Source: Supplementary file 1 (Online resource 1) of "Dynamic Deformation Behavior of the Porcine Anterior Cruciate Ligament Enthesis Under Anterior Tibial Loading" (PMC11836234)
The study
The authors mount pig knee joints, harvested from 6-month-old pigs, in a 6-axis robot, record the motion of the intact knee while the tibia is pushed forward, then cut away part of the bone and ligament to expose a cross section of the anterior cruciate ligament (ACL) attachment (enthesis), and replay the same motion under a digital microscope.

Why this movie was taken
It is one of eight movies of the cut enthesis during 0-200 N of anterior tibial loading, applied at 0.2 mm/s. From the file order and the wide view it is probably the whole femoral enthesis at full extension, but the file has no label, so femoral versus tibial side and knee angle are not certain. One panel, colour reflected light, no fluorescent marker; the section is parallel to the ligament fibres and shows ligament and bone. Some recordings were made with graphite particles scattered on the surface; the paper does not say whether this one was. Playback is about 5x real speed; no clock or scale bar in the frames.

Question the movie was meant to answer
How, if at all, do the ligament fibres and their attachment to bone deform or change angle as the load changes?

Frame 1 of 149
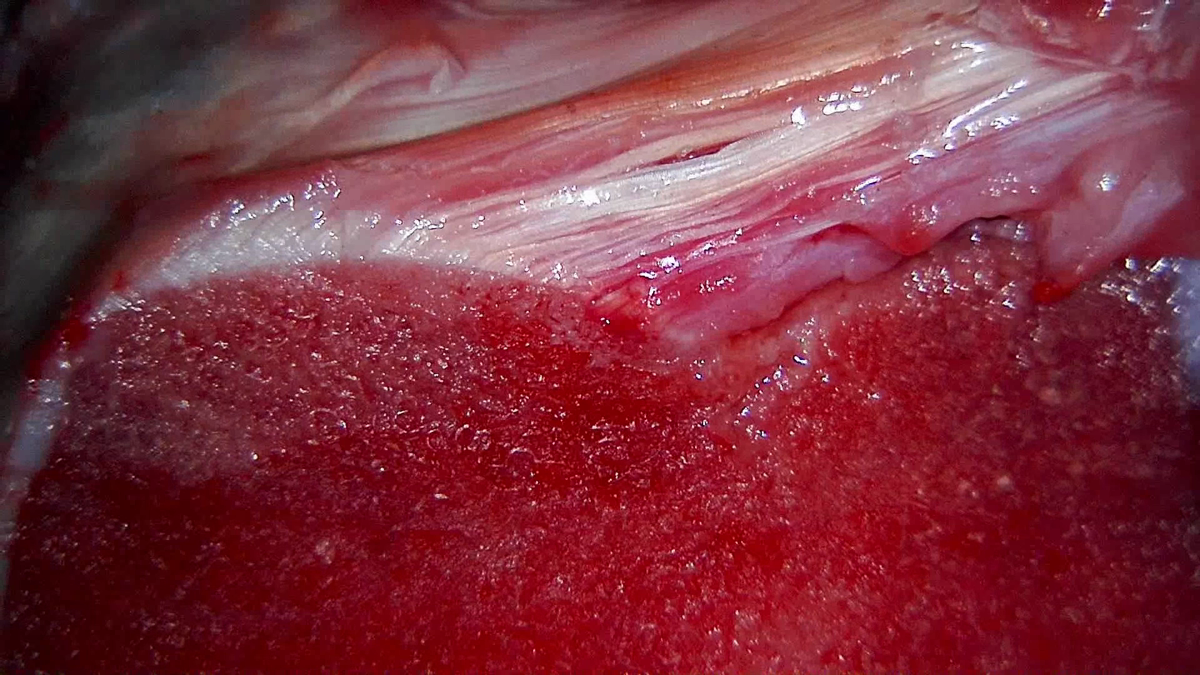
This is the root of a pig's anterior cruciate ligament, cut open along its fibres where it anchors to bone, probably the femur. The ligament is built of bundled type I collagen, laid down and maintained by fibroblasts, and it resists forward sliding of the tibia. In other work, such entheses grade from ligament through uncalcified and calcified fibrocartilage into bone, which spreads stress between a compliant cord and a stiff base; the pig's femoral attachment has this direct zone and also an indirect zone next to the cartilage margin, anchored by Sharpey-like fibres [PMC8383361]. Here pale fascicles run obliquely beside the bone, then spread and turn into a dense pale band on its convex edge. That band is probably the insertion, though its cell layers, and which type it is, cannot be resolved. Beneath it lies porous, blood-rich trabecular bone.

The joint is excised, so the test probes passive mechanics: whether 0-200 N stretches the fibres, swings them about their anchorage, or shears the insertion, and which bundles take load first.

The ligament is probably at or near zero load now, although no force is shown. The central fascicles are not yet straight: they leave the root at a shallow angle and curve more steeply farther out. The softer tissue on the bone-facing side is scalloped and folded, with a dark cleft between it and the bone. That tissue could be slack fibres, synovium-like covering or cut ends; its response to loading should help to tell.

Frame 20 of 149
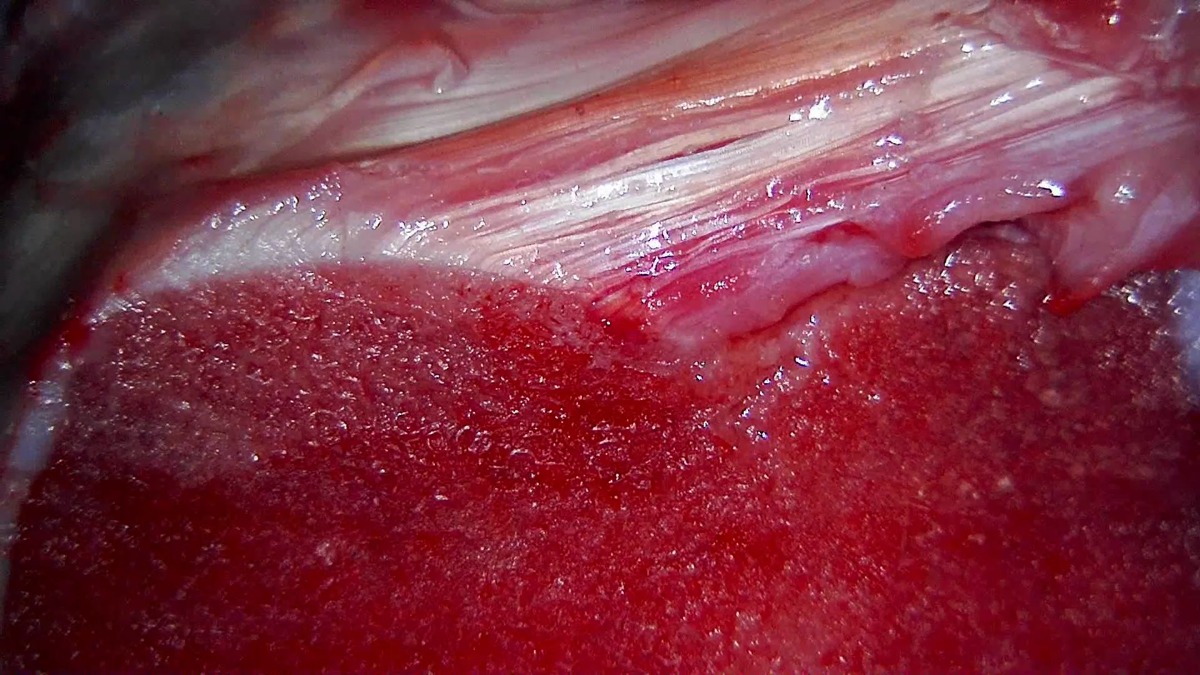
The ligament is beginning to take up load. Its midsubstance slides gradually along the fibre axis, away from the insertion, while the trabecular bone and the dense pale band on its convex edge hardly move. The narrow slit between central fascicles shifts outward and lengthens slightly, and displacement increases across the root with distance from the anchorage. That gradient suggests the fascicles are lengthening near their root rather than the whole piece being carried along. They also look straighter and more sharply separated, as expected if slack and residual collagen crimp are being pulled out (flattening of crimps is thought to be the first stage of tendon stretching [PMC5901217]), although changing reflections on the wet surface add to this impression.

The soft tissue on the bone-facing side moves too: its free flap drifts outward and down over the bone, but the scalloped folds persist. It is therefore probably still slack, either covering tissue or fibres not yet recruited, and is being dragged by its neighbours. The fascicles beside it do not swing toward the bone; near their root they become a few degrees steeper against it, and the central ones change less, so the bone-facing bundles seem to be lifted into line first. No shear or gap appears at the insertion.

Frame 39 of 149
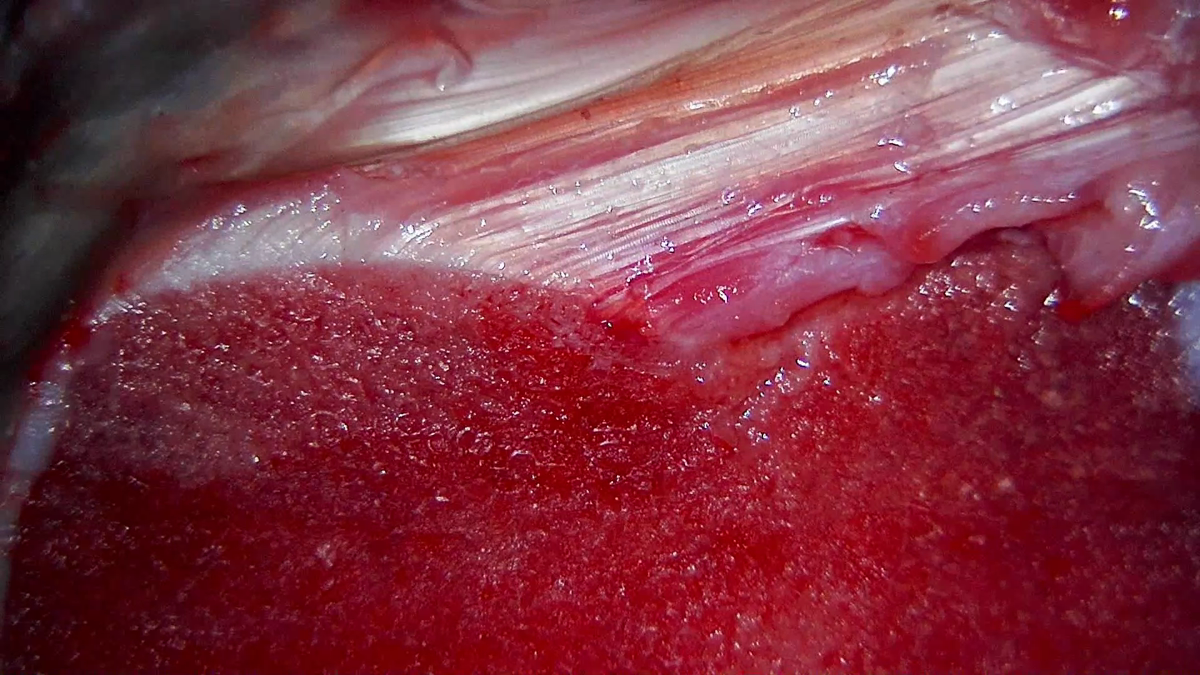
The ligament is carrying more of the load, and its whole width is moving: the bundle on the side away from bone keeps sliding outward along its length, and the folded bone-facing tissue now moves faster than before, outward and down toward the bone. Across the root, outward displacement climbs from almost nothing at the pale band to a plateau along the outer bundle, so lengthening is concentrated near the attachment and the rest travels nearly as one piece. The slit between the central fascicles narrows until it is hard to find, as if the bundles are being drawn together as they tighten.

Fine cross-banding appears along fascicles near the insertion from about frame 26 and is clearest around frames 34-39. It is probably collagen crimp, since a closer recording from the same study shows similar banding on fascicles close to bone; its fine period here could still be exaggerated by image sampling. Its presence means these fibres are not yet fully straightened, so the ligament is probably still in its compliant range.

The folds persist, so the bone-facing tissue still looks slack. The trabecular bone and pale band barely move, and nothing opens at the insertion corner.

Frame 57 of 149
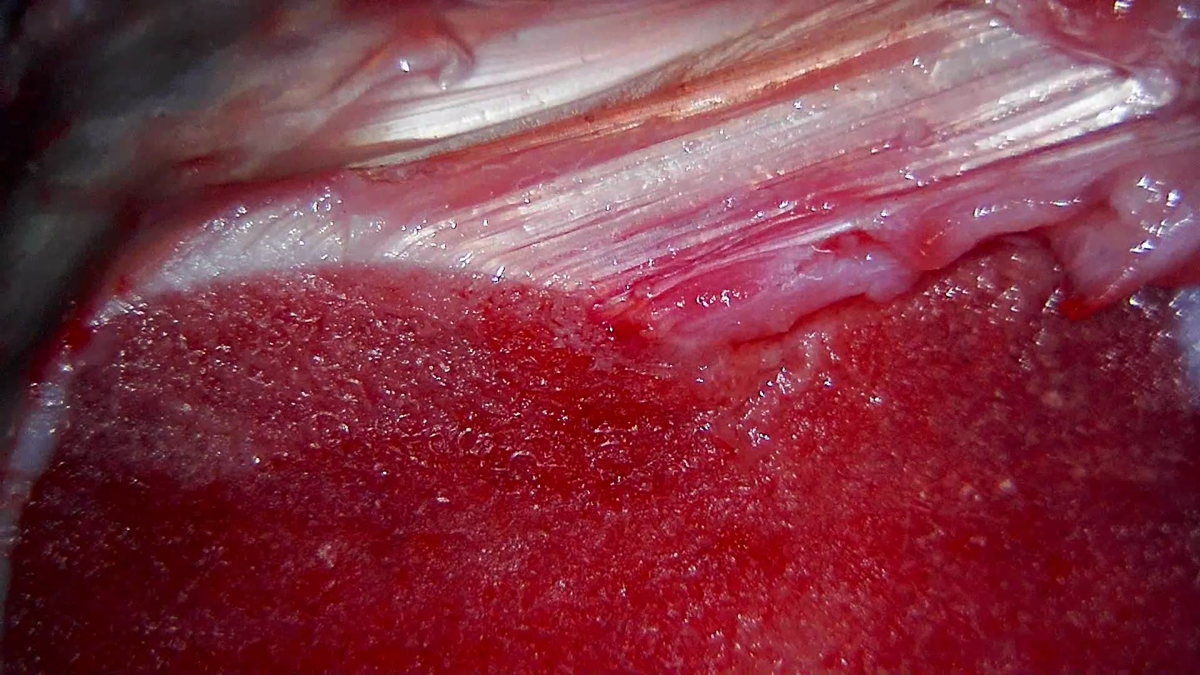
The ligament appears to be finishing its compliant stretch. The cross-banding near the insertion fades through frames 43-52 and is gone by frame 57, as expected if the last visible crimp is pulled out; a close-up recording from the same study loses similar banding as its own loading proceeds. The bundle on the side away from bone now advances along its axis less than half as far as in the previous interval, which fits straightened collagen starting to resist.

The central fascicles have also changed angle: near their root they stand about 4-5 degrees more steeply against the bone than at the start, while the fascicles farther out, which began steeper, have become shallower. The curved bundle has thus straightened into nearly parallel cords along one line of pull. Their pale sheen is dimming too, which could come from lost crimp or from a change in surface tilt.

The bone-facing tissue does not share this slowing. It keeps moving outward and sinks toward the bone almost as fast as before, with its folds and small red pocket intact, so it is carried rather than stretched. The pale band shows no gap or shear; the bone has moved only slightly.

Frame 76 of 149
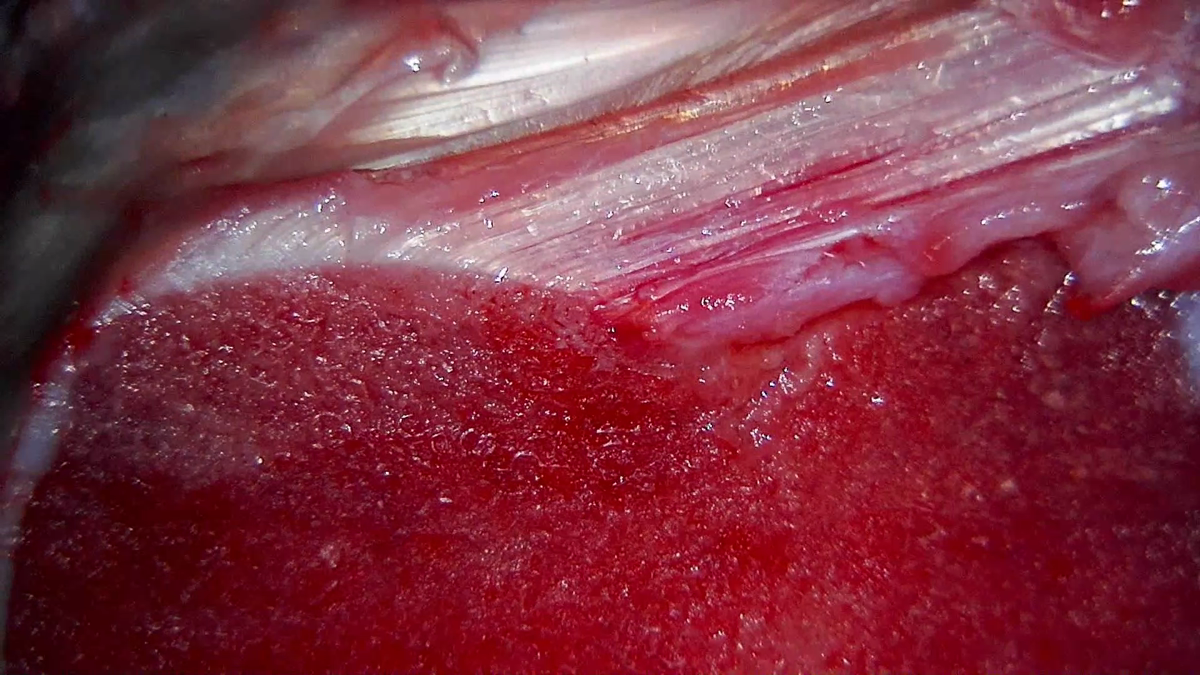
The ligament is now pulling hard enough to shift its own anchorage. The bone, almost still until now, begins to move steadily in the direction of the pull, pale band and all; probably the specimen and its mounting are yielding as tension rises in straightened collagen. With no force trace this is an inference, but other recordings of the study show the same late start of bone movement. About half of the ligament's outward motion in this interval is this shared movement; the rest is real displacement relative to bone, and the outer bundle advances again after its earlier slowing. Loading is therefore continuing, with no recoil.

The fascicles hold the steeper angle they reached while straightening, and the bundle on the side away from bone stops lifting and starts to ease back toward the bone.

Darker seams stand out between the bone-facing fascicles. Tension may be drawing the bundles apart or letting them slide along their thin interfascicular matrix, but the surface glare is also breaking up, which would expose seams already there.

The bone-facing tissue sinks farther toward the bone with its arch and folds intact, supporting the view that it carries little load. Bone and pale band move together, with no gap or slip where they meet.

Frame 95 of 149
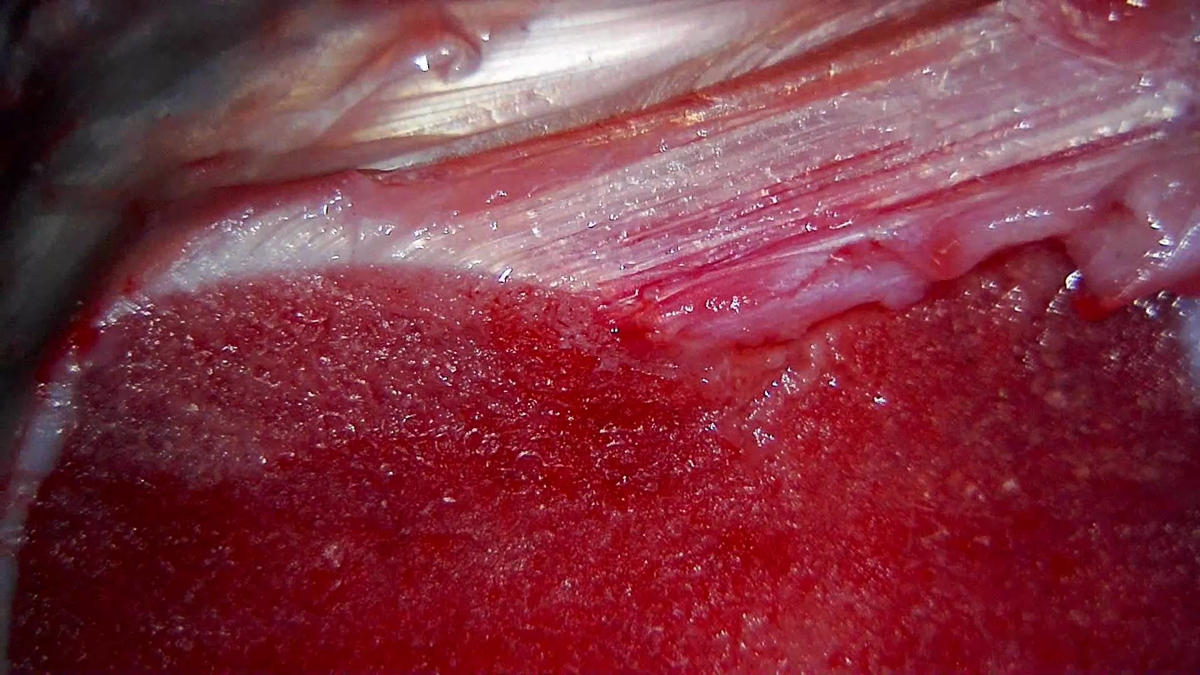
The ligament is still being loaded, and its fascicles are now swinging back toward the bone. The bundle on the side away from bone moves outward and toward the bone together, and the bone-facing fascicles lie about 2 degrees shallower than in the previous frame, while those nearest the root hardly change. An early phase of straightening and steepening has thus given way to a slow swing of the straightened cord, probably as the loaded end follows the tibia's path or turns slightly out of the section plane.

The bone keeps moving along the line of pull at a steady rate, and this shared movement makes up about two-thirds of the outward motion seen in the midsubstance. The remainder, measured against bone, is as large as in the previous interval, so stiff stretch or slow viscoelastic creep continues.

The bone-facing fascicles show more numerous, longer dark seams, while the broad sheen farther out fades. Bundles may be sliding or tilting slightly relative to one another, but the change in reflection prevents reading this as strain.

The folded tissue beneath them shifts outward and sags toward the bone more slowly than before, its arch and cleft persisting, so it still behaves as a slack passenger. The pale insertion band stays joined to the bone, with no visible gap or slip.

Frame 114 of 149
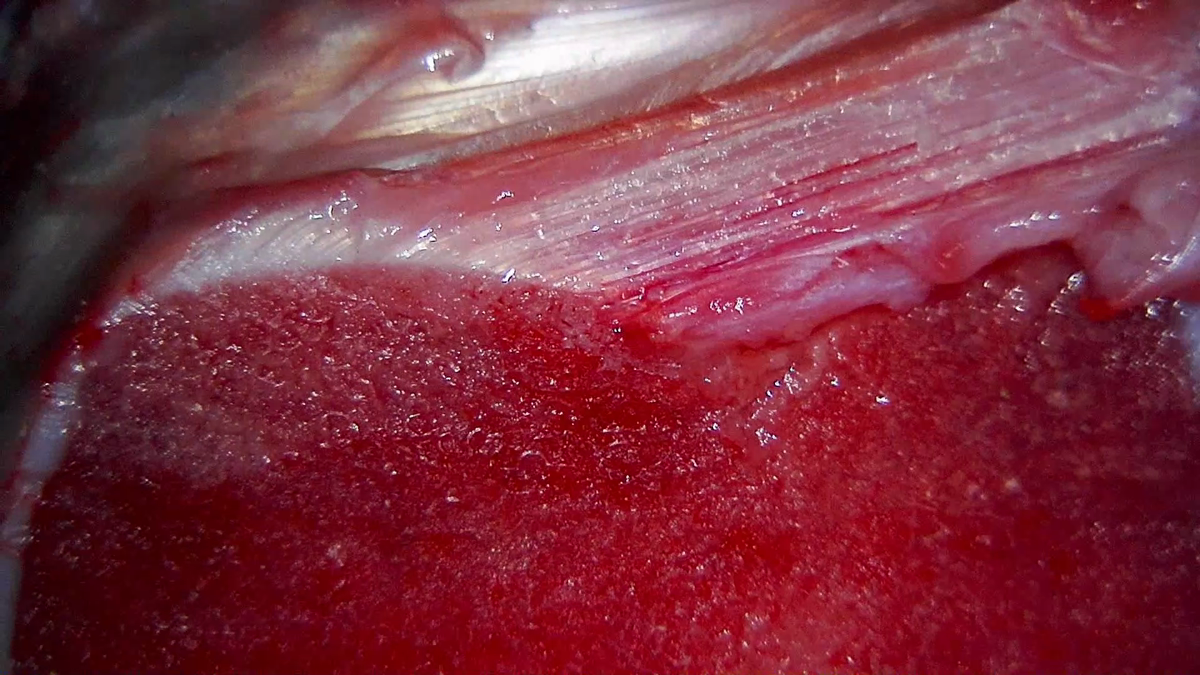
The ligament has not reached a standstill: it is still being loaded at a nearly constant rate. Bone and pale band continue to move together along the line of pull, and relative to them the bundle on the side away from bone travels outward and toward the bone by almost as much as in the previous interval. The central fascicles near the root also come down by about 1-2 degrees, so the slow swing toward the bone has spread to them. That fits a straightened, stiff cord whose free end is still being carried by the tibia while the mounting yields a little.

The folded bone-facing tissue is slowing. It shifts only slightly outward and sags a little farther, perhaps because it is coming to rest on the bone or is no longer being dragged as strongly.

A few seams between the bone-facing fascicles look slightly sharper. The one that seems to end abruptly runs up to the edge of the small pale nodule on the surface, which probably covers it; nothing shows torn fibres. The change in contrast is small, so it does not establish that bundles are separating.

The folds and arch persist, so that tissue still seems slack, and the insertion shows no visible gap or slip.

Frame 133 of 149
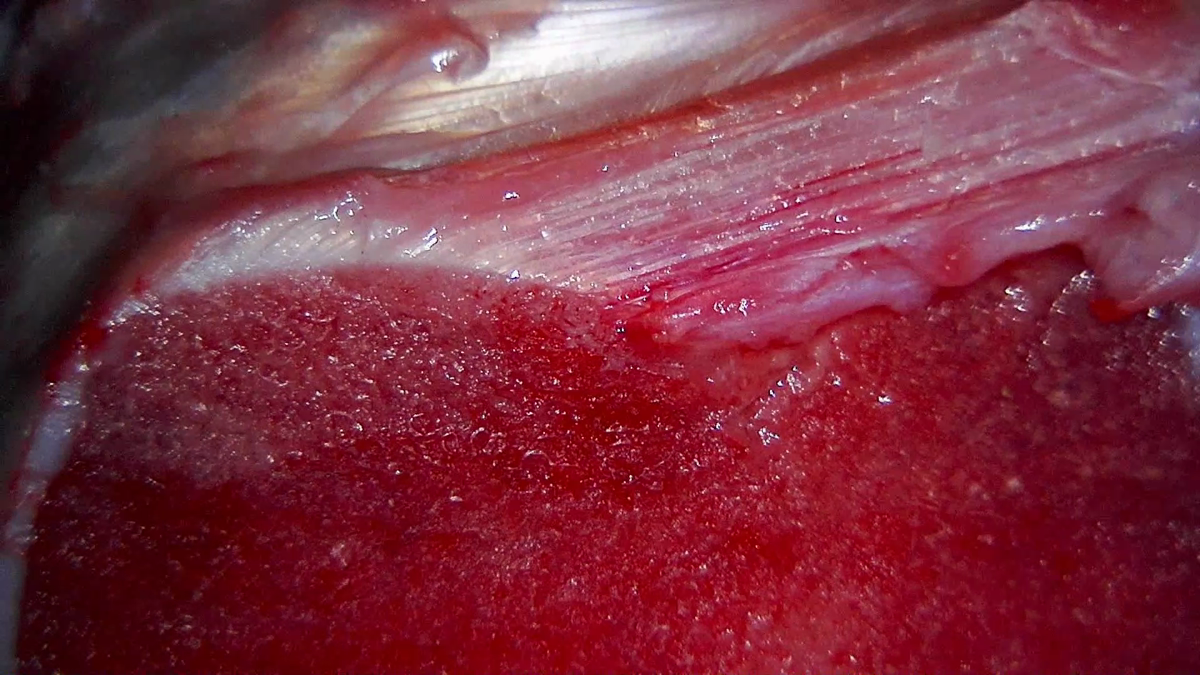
The ligament is still moving throughout this interval, at close to the previous rate, so the load is probably still rising rather than being held. Bone and pale band slide on together along the line of pull, and relative to them the outer bundle adds another small step outward and toward the bone. There is no recoil toward the insertion, so unloading has not begun. The steadiness fits an imposed motion acting on stiff, mostly straightened collagen and on a slightly yielding mounting; slow viscoelastic creep could contribute, but without a force reading it cannot be separated.

The fascicle angle near the root changes by a fraction of a degree at most, so the swing toward the bone is nearly finished there.

The seams between the bone-facing fascicles keep almost the same contrast, including the one that runs up to the nodule, while small glints rearrange along the bundles. This gives no support to the bundles separating progressively, and a shifting fluid film on the wet surface is enough to explain the glints.

The folded tissue creeps on slightly and keeps its arch and red pocket, so it still looks slack. The pale band remains joined to the bone, with no gap or slip.

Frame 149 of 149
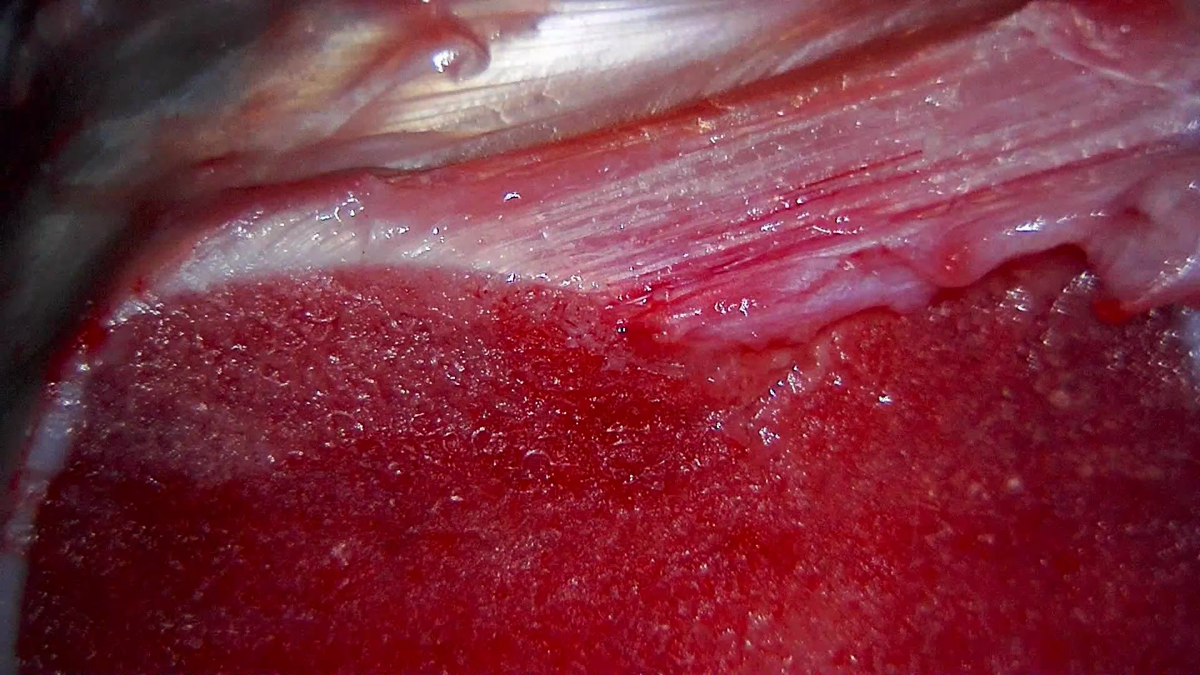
The ligament comes to a stop. Bone, fascicles and folded tissue make a last small advance together until about frame 137-139, then all halt at once and stay put to the end. The simultaneous halt fits the end of the imposed movement, so the closing frames probably show the ligament held at or near peak load. There is no recoil toward the bone, so unloading is not shown, and no visible creep in this short hold.

The seams between the bone-facing fascicles change little in contrast, and only the glints flicker. There is no sign of progressive separation or torn fibres.

Over the whole movie, the ligament first slides outward, straightens and steepens against the bone, with crimp-like banding vanishing by about frame 57. It then keeps moving more stiffly while the bone itself yields along the pull, and the fascicles swing back toward the bone by a few degrees. Roughly half of the outer bundle's displacement relative to bone comes in each phase, and it rises across the root to a plateau in the midsubstance. The folded tissue sinks toward the bone but stays slack. The pale band stays joined to bone without visible gap or slip; strain within the fibrocartilage may be too small to see here.

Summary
The ligament root is a cord of type I collagen fascicles that spreads into a dense pale band, probably the insertion, on porous trabecular bone. Only passive mechanics are tested. Times are frame numbers, because no clock or force is shown.

From frame 1 to about 57 the fascicles take up slack. They move outward along their axis, the curved bundle straightens, and crimp-like cross-banding, seen from about frame 26, is gone by 57. Bone hardly moves, consistent with a compliant "toe" range. From about 57 to 137 the bone itself moves steadily along the pull, probably because specimen and mounting yield under rising tension. The ligament continues to advance relative to bone and swings slightly toward it. At about 137-139 all motion stops and the position is held to frame 149, probably at or near peak load.

The bone-facing tissue is carried outward and sinks toward the bone but stays folded, so it is probably slack. Fascicle seams stand out more after frame 57, with little net change from 95 to 149.

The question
Largely answered for the ligament. Measured against bone, the outer bundle covers about half of its displacement by frame 57 and half afterwards. Displacement rises from little at the pale band to a plateau a short way along the bundle, so lengthening is concentrated near the root.

Fibre angle changes in two phases. The central fascicles near the root steepen against the bone by about 4-5 degrees by frames 57-66, then fall back by about 2-3. The bone-facing fascicles steepen earlier, by frame 20-30, and end near or slightly below their starting angle. Part of this is loss of curvature, and rotation out of the section plane may contribute.

The pale band and bone stay joined, without visible gap or slip. A slight apparent shortening of the bone (under 1%) is probably a turn of the specimen rather than bone strain. Small strain within the insertion cannot be excluded. Without force or scale, neither stretch nor angle can be tied to a load, and unloading is not seen.

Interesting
1. The bone-facing tissue stays folded to frame 149 and sinks toward the bone while neighbouring fascicles straighten. It could be synovium-like covering, cut ends, or fibres recruited only at other knee angles; in other work the ligament is ensheathed by synovium [PMC10253789]. Slackness is fairly likely; identity is unknown. Histology of the same section, and replay at several flexion angles, would separate these.

2. The central fascicles lose their pale sheen steadily after about frame 20, while bone brightness stays constant, so the lamp did not simply dim. A closer recording from the same study dims as its crimp banding disappears, so lost crimp is a plausible cause; tilting or twisting of the cut face, or spreading fluid, could do the same. Polarised imaging with stereo surface tracking, repeated after blotting, would test this.

3. Bone starts to drift along the pull at about the time the banding vanishes, and stops when the ligament stops. Several other recordings of the study show a similar late start. If mounting compliance is the cause, bone drift is a rough internal gauge of tension, placing the toe-to-stiff transition near frame 57. A synchronised force trace, or a marker on the clamp, would test it.

